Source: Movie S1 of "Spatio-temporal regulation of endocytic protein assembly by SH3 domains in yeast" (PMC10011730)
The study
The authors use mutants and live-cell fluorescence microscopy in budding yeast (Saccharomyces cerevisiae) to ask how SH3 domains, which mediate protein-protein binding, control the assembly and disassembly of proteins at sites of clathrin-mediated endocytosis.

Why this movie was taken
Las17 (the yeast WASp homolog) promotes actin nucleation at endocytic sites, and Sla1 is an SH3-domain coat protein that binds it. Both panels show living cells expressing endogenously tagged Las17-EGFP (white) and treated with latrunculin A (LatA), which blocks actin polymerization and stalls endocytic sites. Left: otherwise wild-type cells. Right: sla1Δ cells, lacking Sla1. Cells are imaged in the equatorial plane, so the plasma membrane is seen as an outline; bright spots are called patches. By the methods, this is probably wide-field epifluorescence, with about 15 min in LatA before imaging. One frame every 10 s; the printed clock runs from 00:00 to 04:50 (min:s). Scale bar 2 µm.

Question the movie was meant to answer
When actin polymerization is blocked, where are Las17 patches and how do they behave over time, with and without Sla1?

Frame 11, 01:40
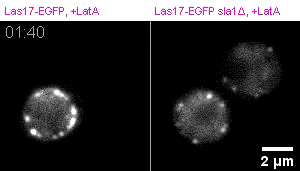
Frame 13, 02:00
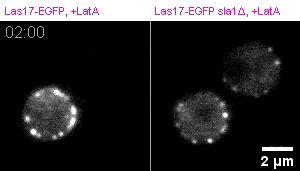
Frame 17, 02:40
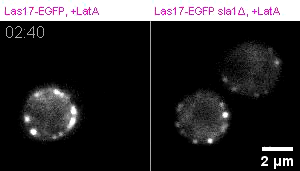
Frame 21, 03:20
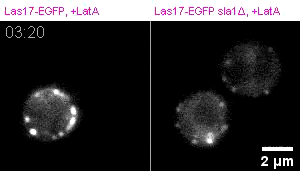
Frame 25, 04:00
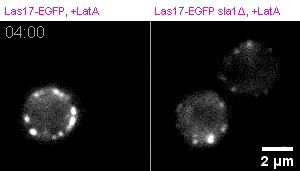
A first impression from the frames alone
A bright patch vanishes in one interval as the base gains at least as much signal. Seen: the lateral patch keeps its place and brightness through 03:00 and is gone at 03:10 without gradual fading, while its two dim neighbours remain. Earlier notes found the base gained at least as much signal in the same 10 s, with whole-cell signal nearly unchanged. Inference: this looks more like detachment and transfer of an intact cluster over about 1.7 µm than like molecule-by-molecule disassembly. One caveat is that a cloud already lay beside the base at 02:50, so a second cluster coming into focus could explain the gain.

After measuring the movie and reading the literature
A Las17 spot vanishes as another brightens
In one drug-treated yeast cell lacking Sla1, a bright Las17 spot at the edge vanished within 10 seconds as a site 1.65 µm away brightened, but that site was already brightening and such pairings in this cell are no more common than chance.

The test this claim most needs, following the same molecules from one site to the other, cannot be run on this movie. The test that could be run came out against it: in the lower sla1Δ cell, 9 of 29 transitions contain an abrupt local loss, and only 1 coincides with a large distant gain, where 1.55 would be expected by chance.

When actin polymerization is blocked, Las17 normally sits in persistent patches at stalled endocytic sites; without Sla1 this hold weakens. The reader saw a bright edge patch vanish between 03:00 and 03:10 while the base gained signal, and proposed that an intact cluster travelled there.

The disappearance is real. The patch is absent at frame 12, bright in frames 13-19 and at background in frame 20. Its centre is saturated, but unsaturated pixels show only about 15% decline beforehand, and dim neighbours persist. Drift does not explain it. The WT LatA cell has no loss of this size in 29 transitions, though that is one cell.

The base gain is real but weak evidence. Disc totals match (-6,749, +6,659), yet both sites are clipped and a compact-spot fit gives under half the loss. Whole-cell totals vary too much to show conservation. The base was already rising; its trend accounts for about 2,500 of the 6,659. Its cloud made an equal step at 02:40 with no patch lost. In favour of transfer, this transition ranks first of 29 for loss and, by sectors, for distant gain. That is one event chosen afterwards.

Abruptness does not identify detachment. In Movie S3, without LatA, 34 of 45 WT patches fell from 80% to 20% in under 10 s. No other movie has this genotype and drug.

The source paper very likely plots this patch as kymograph c in Figure 2A, classes such patches as bright and transient, and finds them in 82% of LatA sla1Δ cells against 28% of WT. For cytoplasmic patches the authors say they cannot tell turnover from movement out of focus. Sun et al. 2017 saw Las17 patches roaming cortex and cytoplasm in a related linker mutant, with actin comet tails.

Judgement: the loss is an ordinary example of a reported phenotype; how it ended and its cause are untested. Transfer stays possible at about 15%. Whether Las17 clusters relocate without actin remains open; sub-second 3D imaging with photoconversion would decide.

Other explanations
(a) The same cluster detached and arrived at the base (the reader's reading): about 15%. For: coincidence, matched disc totals, top-ranked transition. Against: prior rise, clipping, aperture dependence, no intermediate position, chance-level pairing over 9 losses.
(b) The cluster left the focal plane or entered the cytoplasm, with an unrelated base gain: about 40%. For: cytoplasmic patches in 54% of LatA sla1Δ cells, and the authors allow movement out of focus. Against: no blur left at the site (ring mean 42 at f20, 40 at f12).
(c) Local disassembly within 10 s: about 40%. For: 34 of 45 WT patches fall that fast without LatA. Against: no earlier fade; a matching rise of the diffuse pool would be hidden by SD 9,640; different conditions.
(d) Drift, focus jump, lamp or splice artefact: under 5%. Against: shifts 0.6 px or less, neighbours persist, no duplicated frames. Saturation is real but does not create the loss.

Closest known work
PMC10011730 (opened): same movie and very likely the same patch in kymograph c. Left over: only the coincident base gain, which tests at chance.
PMC5559269, Sun et al. 2017 eLife (opened in passages): nearest other paper. In sla1W41AW108A pan1ΔPRD cells Las17 patches move along the cortex and through the cytoplasm and meet static coat patches only transiently (4.6% of 131 patches), imaged every 1.8 s. Same: Las17 clusters moving apart from coat sites when Sla1-type links are lost. Differs: stronger mutant, actin comet tails present; no LatA result in the passages found. What would be new is Las17 clusters relocating without actin polymerization; this movie does not show it.
PMC12081870 (abstract opening only, not opened): Sla1 tandem SH3 binds Las17 strongly.

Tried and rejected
Drift, focus and repeated-frame checks: no artefact explains the loss. Whole-cell conservation rejected as evidence (SD 9,640 against -180). Sector ranking favoured transfer (first of 29), but the full pairing test did not: 1 coincidence of 9 losses, P=0.87, rho=-0.07. That test has low power for one rare event and cannot exclude it. WT LatA cell: 0 of 29 large losses. Movie S3: abruptness at 10 s does not discriminate, 34 of 45 WT falls under 10 s, conditions differ. Upper sla1Δ cell not put through the pairing test. Searches found no report of Las17 site-to-site transfer in LatA sla1Δ cells (title and abstract matching only).

